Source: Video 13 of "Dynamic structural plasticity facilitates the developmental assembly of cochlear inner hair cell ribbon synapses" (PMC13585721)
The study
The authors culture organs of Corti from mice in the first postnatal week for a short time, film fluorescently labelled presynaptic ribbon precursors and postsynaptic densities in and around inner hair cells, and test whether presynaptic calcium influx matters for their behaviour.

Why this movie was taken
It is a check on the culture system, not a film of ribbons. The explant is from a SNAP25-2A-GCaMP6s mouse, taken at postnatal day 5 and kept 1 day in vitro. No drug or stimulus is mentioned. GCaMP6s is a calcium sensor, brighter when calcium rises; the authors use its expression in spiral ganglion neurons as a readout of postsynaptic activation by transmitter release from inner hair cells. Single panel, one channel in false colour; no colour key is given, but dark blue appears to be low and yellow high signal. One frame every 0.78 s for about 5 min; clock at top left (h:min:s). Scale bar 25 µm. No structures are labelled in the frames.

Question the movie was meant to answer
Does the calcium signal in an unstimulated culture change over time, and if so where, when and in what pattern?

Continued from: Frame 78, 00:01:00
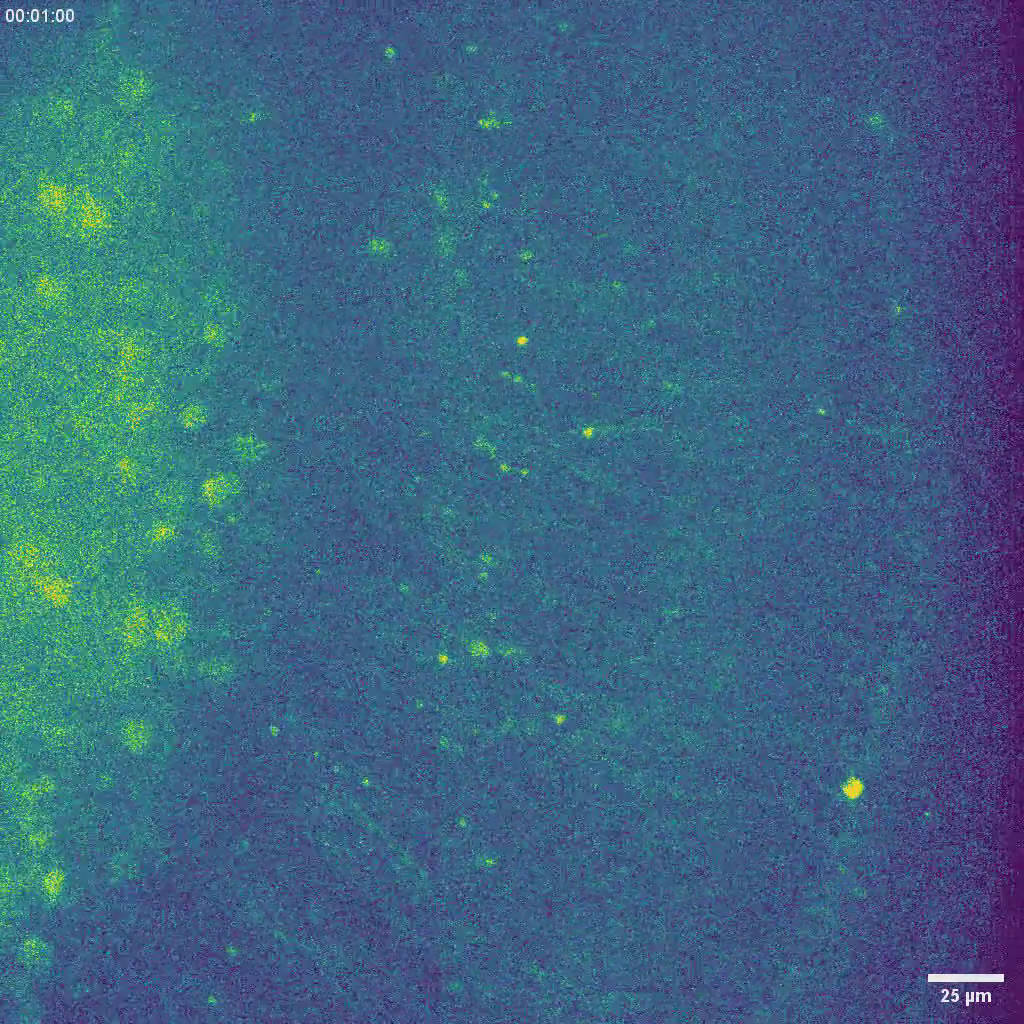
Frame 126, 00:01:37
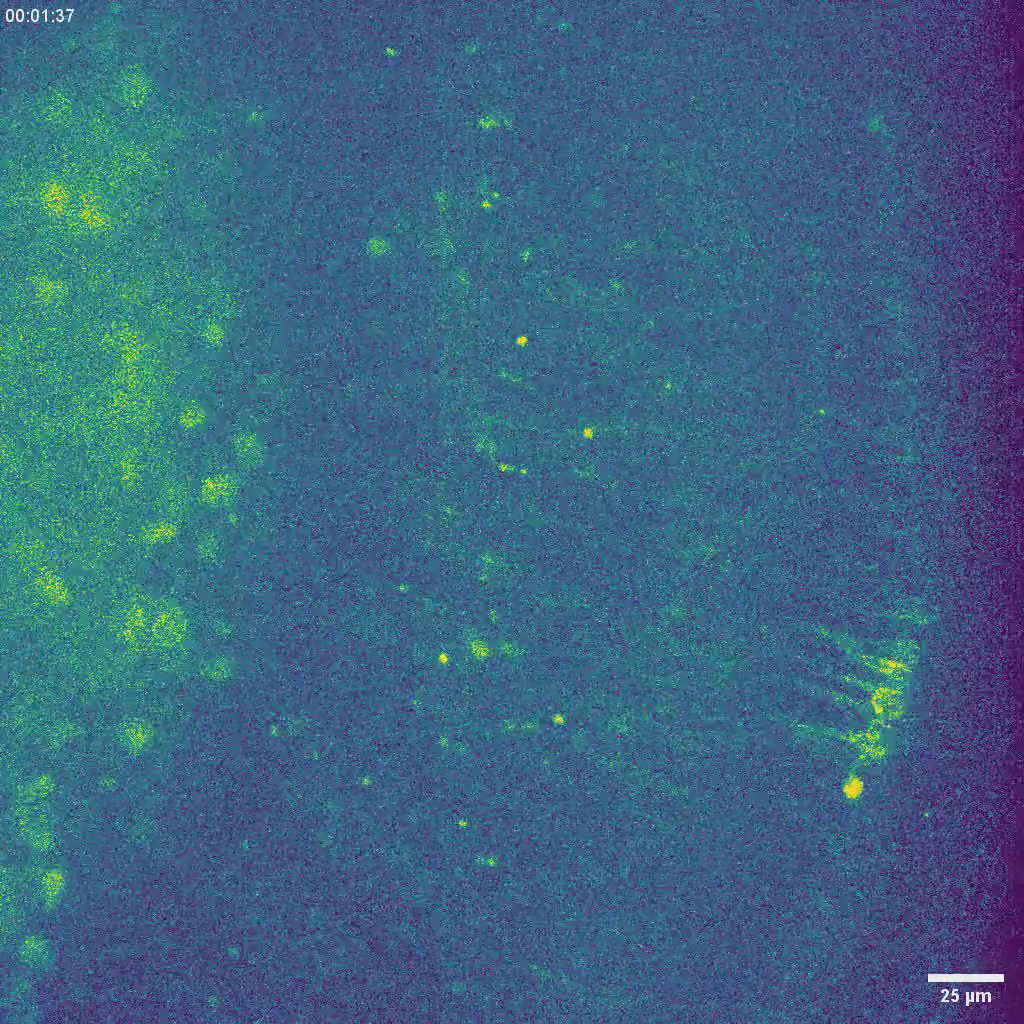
The spiral ganglion fibres rest for about 20 s, then fire a series of smaller bursts at different places, so the spontaneous drive varies in reach as well as timing. The last burst first appears to run on beyond the field: a soma at the ganglion's end facing that direction lights up at about 65 s, when no terminals in view are active.

Between 79 and 89 s three separate stretches of the presumed inner hair cell row then fire in turn, each for about 2-3 s. GCaMP6s rises first along roughly 55 µm at the end farthest from the round body, then along about 50 µm in the middle, and then along more than 100 µm from the round body outward, continuing out of view. Quiet terminals lie between them, so these are probably distinct groups of hair cells driven by separate supporting-cell events rather than one passing wave. Each time, the ganglion brightens in the part facing the active stretch.

After about 9 s of quiet, at 97 s, terminals along some 60 µm beside the round body are active again. Their cup-like endings suggest about six neighbouring hair cells. Radial fibres light up for only a short distance and no soma responds yet, so this may be an onset. Some of these terminals fired about 9 s before, so recovery can be that short. The round body remains saturated and uninformative.

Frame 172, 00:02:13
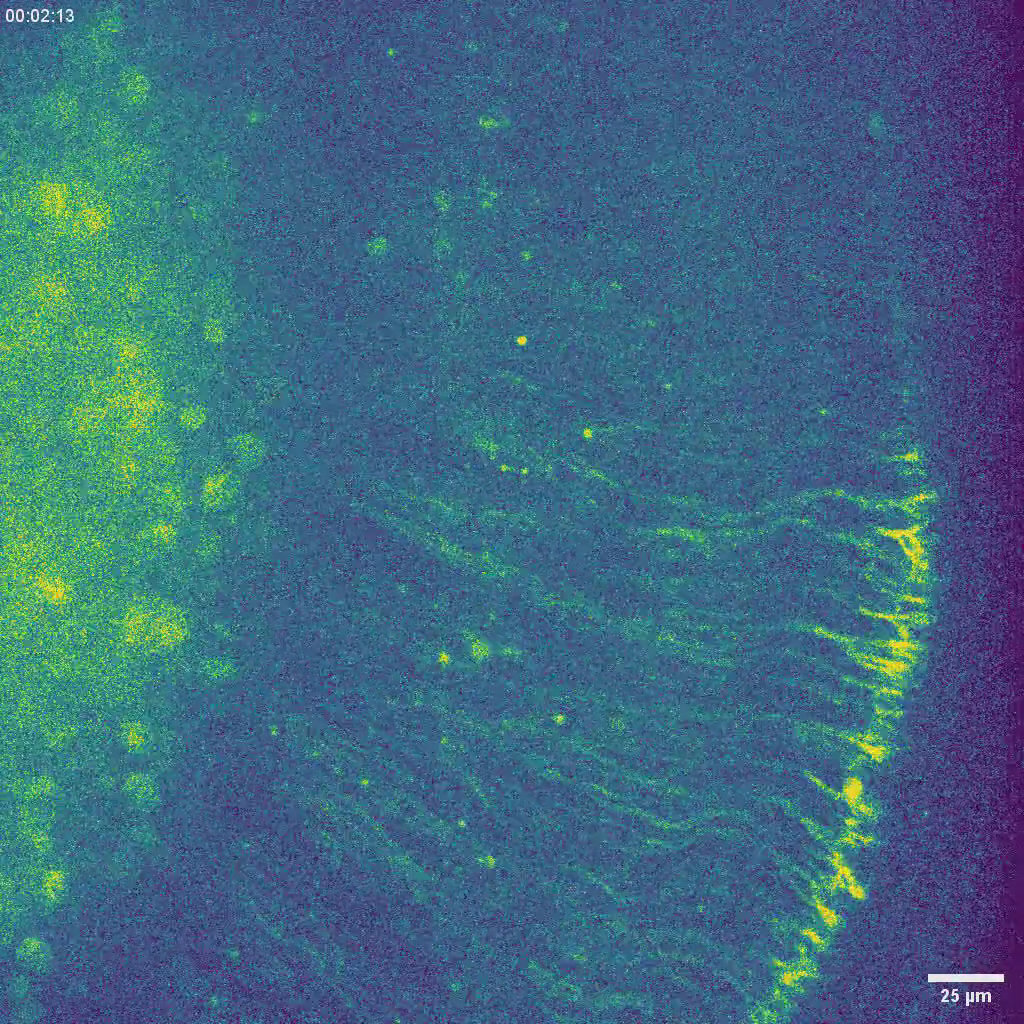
The spiral ganglion fibres fire four bursts in about 35 s, the last covering the longest stretch at once so far. The 97 s event was an onset: within a second GCaMP6s spreads to about 130 µm of the presumed inner hair cell row, then clears by 101 s. A small flare follows at 105-107 s at the end farthest from the round body. At 109 s terminals in the middle fire, growing from 30 to about 115 µm, with two small groups nearer the round body lighting up a second later. About 40 µm fires at 130 s.

The large burst then enters from beyond the field past the round body at 131 s. Within 0.78 s a separate stretch about 65 µm long becomes strongly active on the other side of that body, with only weak terminals between, and by 133 s the gap has filled to make about 200 µm. Simple relay would not leave a gap, so either hair cells share a drive and differ in threshold, or two sites triggered close together.

Terminals that fired at 99 s joined the 110 s burst, so groups can overlap and re-fire within about 11 s. Radial fibres light up for up to about 175 µm, and the deep ganglion brightens broadly while several edge somata barely change. The responding cell bodies probably lie mostly below focus; the edge cells may serve other regions or be disconnected.

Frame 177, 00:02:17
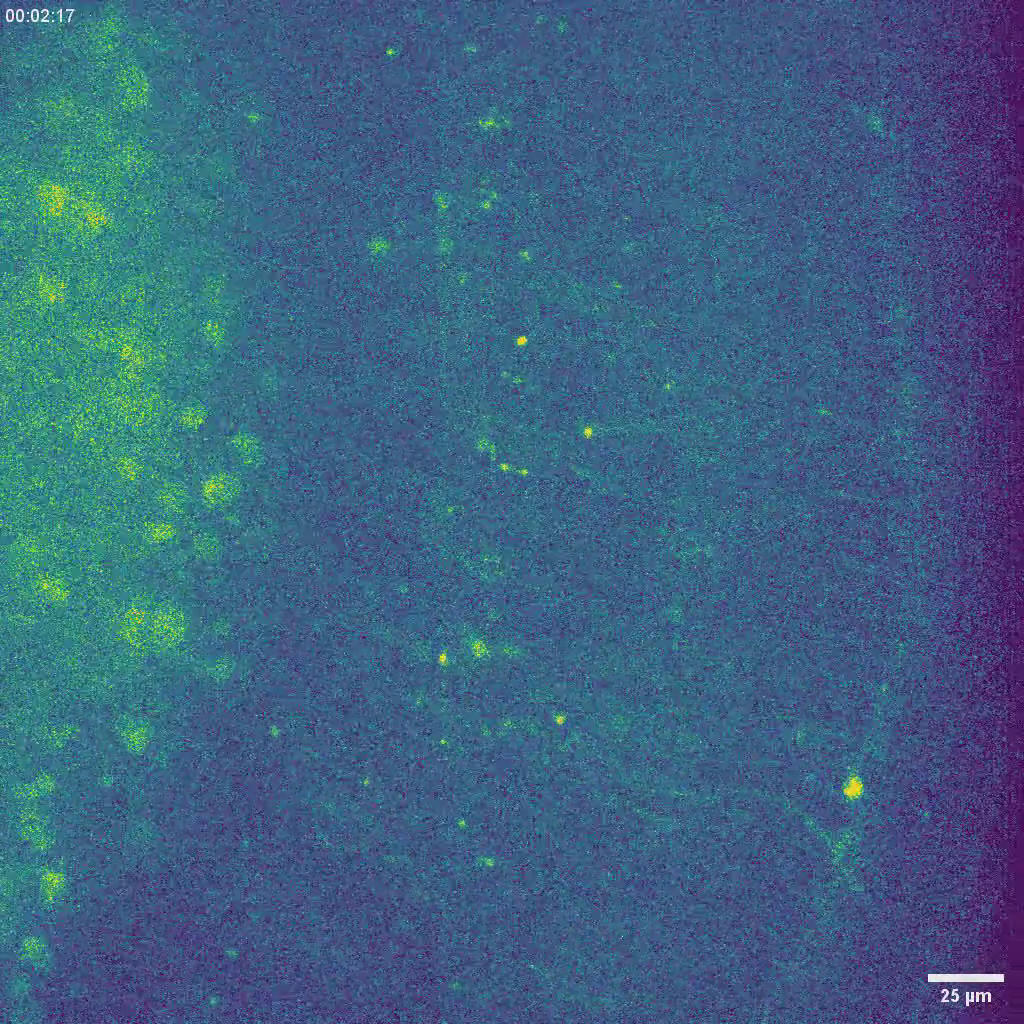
The burst ends by contracting. Within about 1.5 s, terminals at both ends of the active stretch of the presumed inner hair cell row lose most of their GCaMP6s signal, while those near the round body stay active and their radial fibres become easier to follow. By 135 s, a group about 25 µm wide just beside that body brightens again while most neighbours fade. It clears to faint traces by 137 s.

The rebrightening means calcium entered again, so slow clearance alone cannot explain the persistence. Those hair cells probably kept releasing glutamate, or released a second volley. Extracellular potassium falling below threshold at the margins first would produce this inward retreat; in other cochleae supporting cells shrink after each release, which helps dilute it (PMC7015667). None of this is visible here. The pattern differs from the one-way travel at 55 s.

The deep ganglion glow is still high as the row's ends fade, then subsides too. A separate patch of somata at the ganglion end far from this stretch brightens at about 134 s although no terminals facing it are strongly active in view, so hair cells beyond the field probably fired as well. The round body stays saturated through the shutdown, again unlike the terminals around it.

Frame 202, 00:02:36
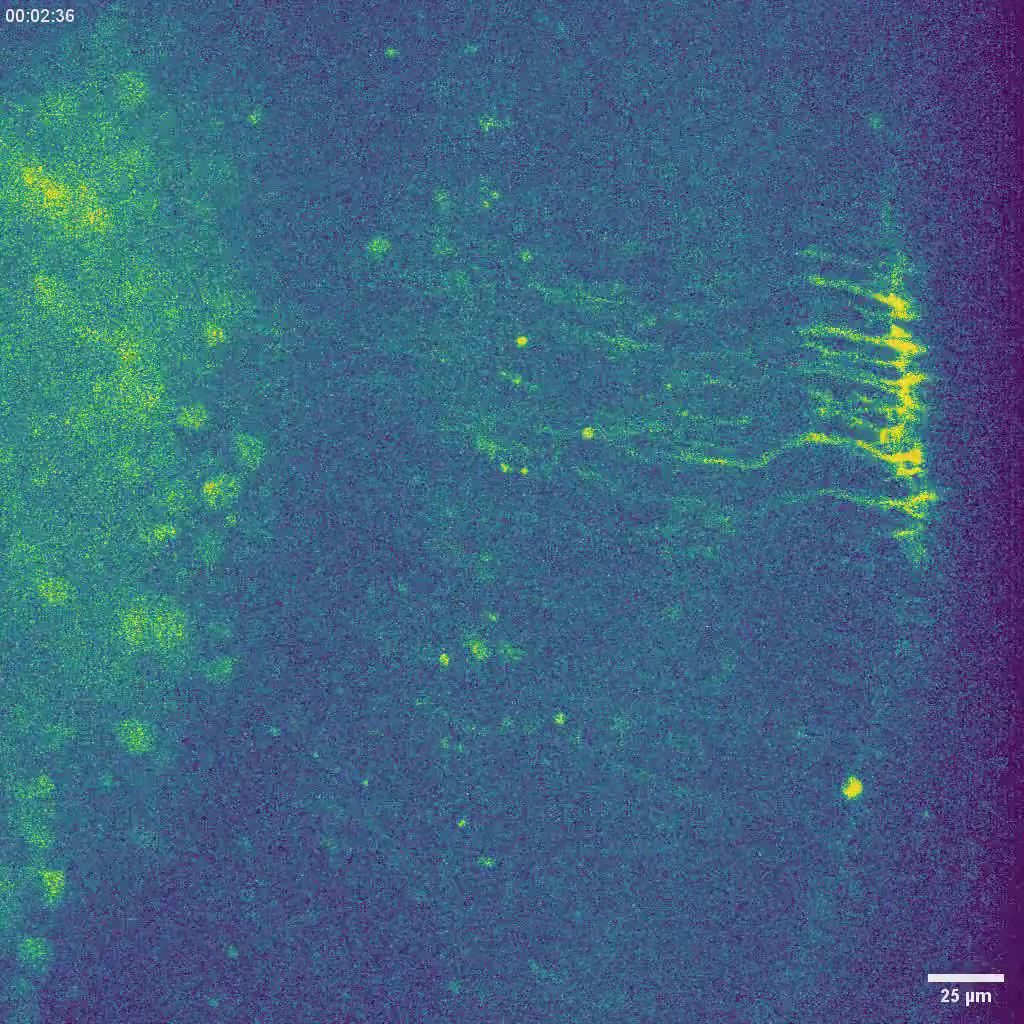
The spiral ganglion fibres rest after the last traces beside the round body clear by about 140 s, with only a faint flare of some 15 µm at 141 s, then fire a new burst from a different part of the presumed inner hair cell row. At 156.0 s a weak rise appears in terminals along about 30 µm in the middle of the row, and one 0.78 s frame later terminals along roughly 115 µm on both sides of it are saturating. Active fibres sit about 10 µm apart, close to inner hair cell spacing, so perhaps ten neighbouring hair cells are releasing glutamate together.

Some winding fibres can be traced 100-140 µm toward the ganglion, where a compact patch of a few somata brightens while most others do not. They probably receive this volley, though fibres cannot be followed into them.

The terminals near the round body, the last to fall silent before, stay quiet. Bursts thus start at more than one site. Other terminals have re-fired within about 10 s, so the silence here after almost 20 s more likely means that the drive has not reached these hair cells than that they are still recovering. The round body again does not visibly change.

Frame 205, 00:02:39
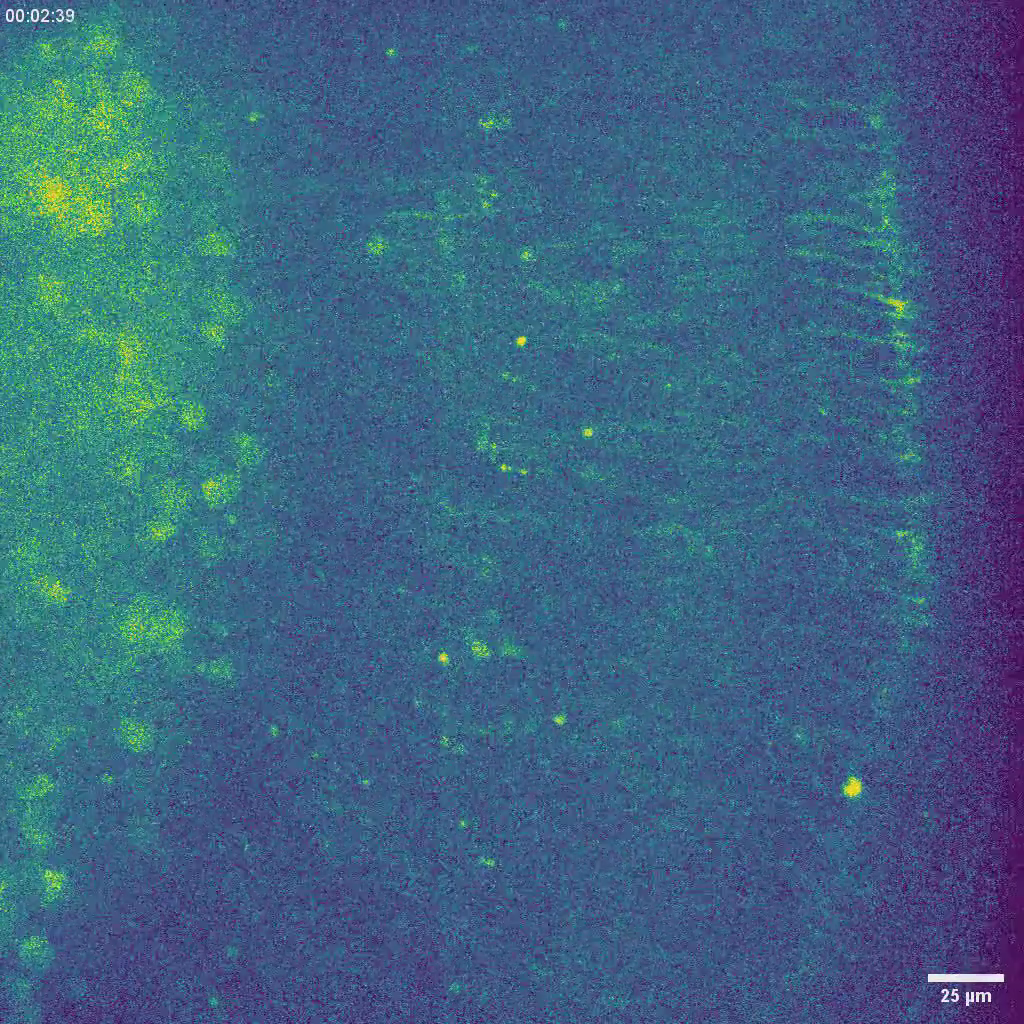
The spiral ganglion fibres complete this burst by spreading it both ways along the presumed inner hair cell row, then shut down within about 2 s. In one 0.78 s frame the active stretch grows from roughly 115 to more than 200 µm, reaching the edge of the field. The terminals recruited first, in the middle, dim while those on both flanks light up, as expected from a drive that began centrally. The outward steps are faster than supporting-cell calcium waves measured in living cochleae but within the wide range found for spread along inner hair cells (PMC11695946), so the hair cells themselves probably set the pace.

By 159 s most terminals are near baseline, with one small group lingering, so release has probably stopped. Yet the somata stay bright, and the responding patch widens to include an edge cell that also fired in the wave at 53 s, weakening my suggestion that such cells are disconnected. Somatic calcium probably rises later and clears more slowly, since a cell body has more volume per membrane area.

Spread stops about 45 µm short of the round body. The stretch beside that body last fired about 20 s before, longer than the 10 s or so that has sufficed elsewhere, so this burst was probably just out of reach.

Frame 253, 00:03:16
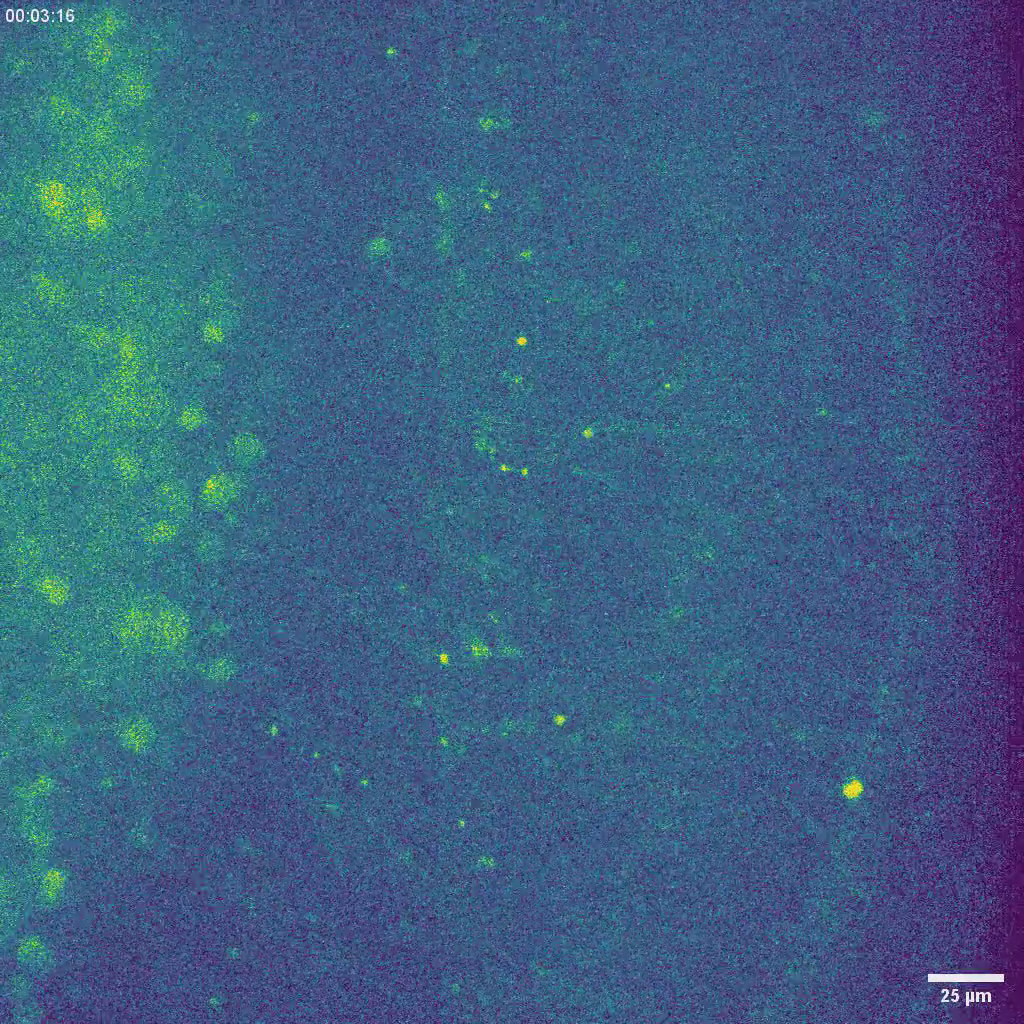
The spiral ganglion neurons return to rest and stay quiet for about 25 s, then fire another burst of a few seconds. By 165 s GCaMP6s is at baseline in the terminals and radial fibres, and the responding somatic patch has dimmed too, so the somata lag the fibres by only seconds before clearing their calcium. One edge soma that was distinct at 159 s sinks almost into the background, so much of its signal was a calcium transient. Many other edge cells hold steady, which suggests strong expression or raised resting calcium.

At 186 s terminals along about 40 µm in the middle of the presumed inner hair cell row light up, growing to some 90 µm within a second and stopping just short of the round body. Terminals at the far end of the row fire at almost the same time, and a group of about 20 µm between the two joins a second later. These separate sites within about 2 s suggest several groups of hair cells triggered together, perhaps by one broad supporting-cell event. All are quiet by 190 s, and the ganglion brightens briefly in the matching parts.

At about 195 s somata at one end of the ganglion brighten without any active terminals in view, so fibres beyond the field probably fired. The round body stays bright while the row rests, so its signal does not depend on bursts.

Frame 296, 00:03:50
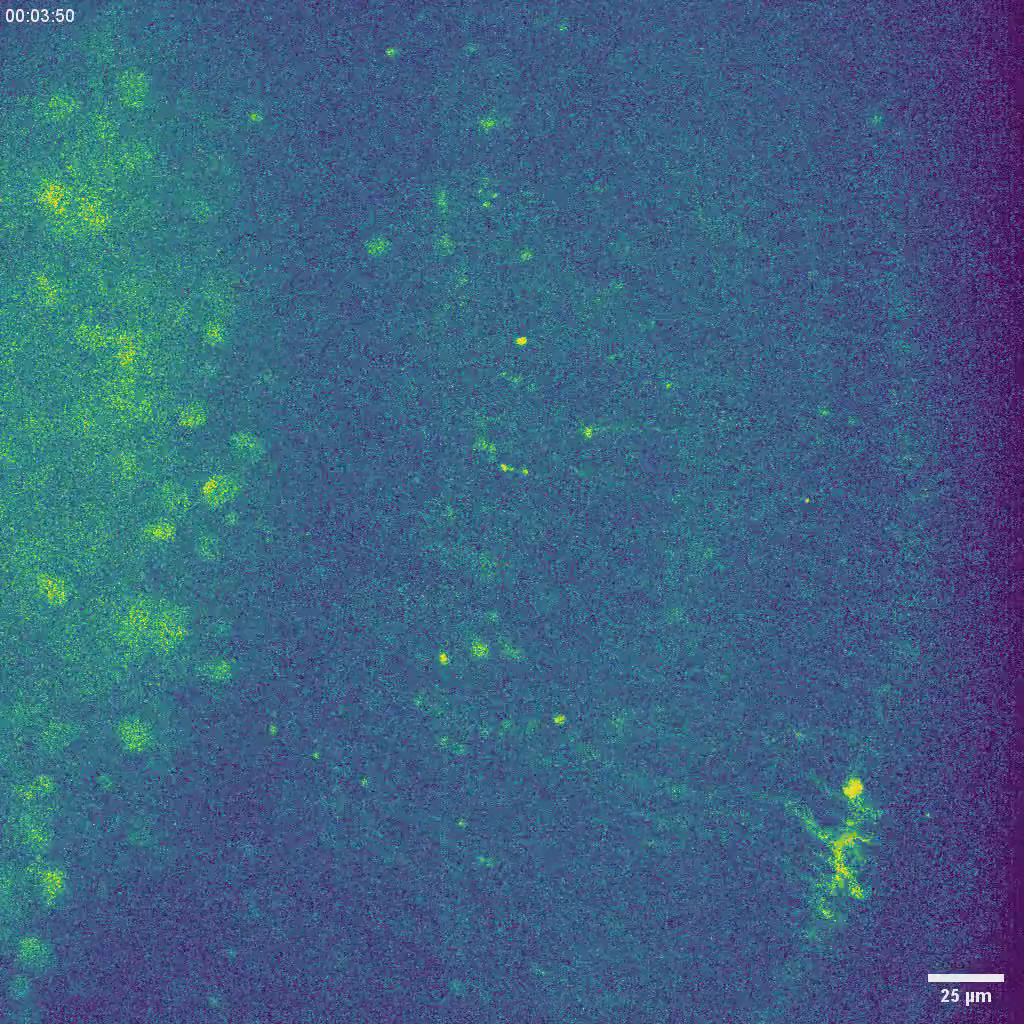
The spiral ganglion fibres fire several small bursts after about 17 s of rest. At 206-208 s GCaMP6s is high in terminals along about 25 µm where the presumed inner hair cell row leaves the field beyond the round body, and several winding fibres can be followed roughly 170 µm toward a ganglion patch that brightens with them, including one clear edge soma. A small group just below the round body is weakly active too, with largely dark terminals between. This patchiness suggests that hair cells differ in threshold or timing, or that there were two triggers.

Two seconds later, at 210-211 s, the opposite end of the row fires along about 15 µm, and the ganglion end facing it brightens. A faint flare of similar size appears at 226 s. These sites lie far apart and are probably separate events.

At 230 s terminals along about 50 µm just beyond the round body become active, with faint fibres extending about 75 µm but no soma clearly responding. Like the 97 s activity, this may be an onset, so its final size is open. Many of these terminals last fired strongly near 137 s, so their silence at 156 s and 187 s was not lasting damage.

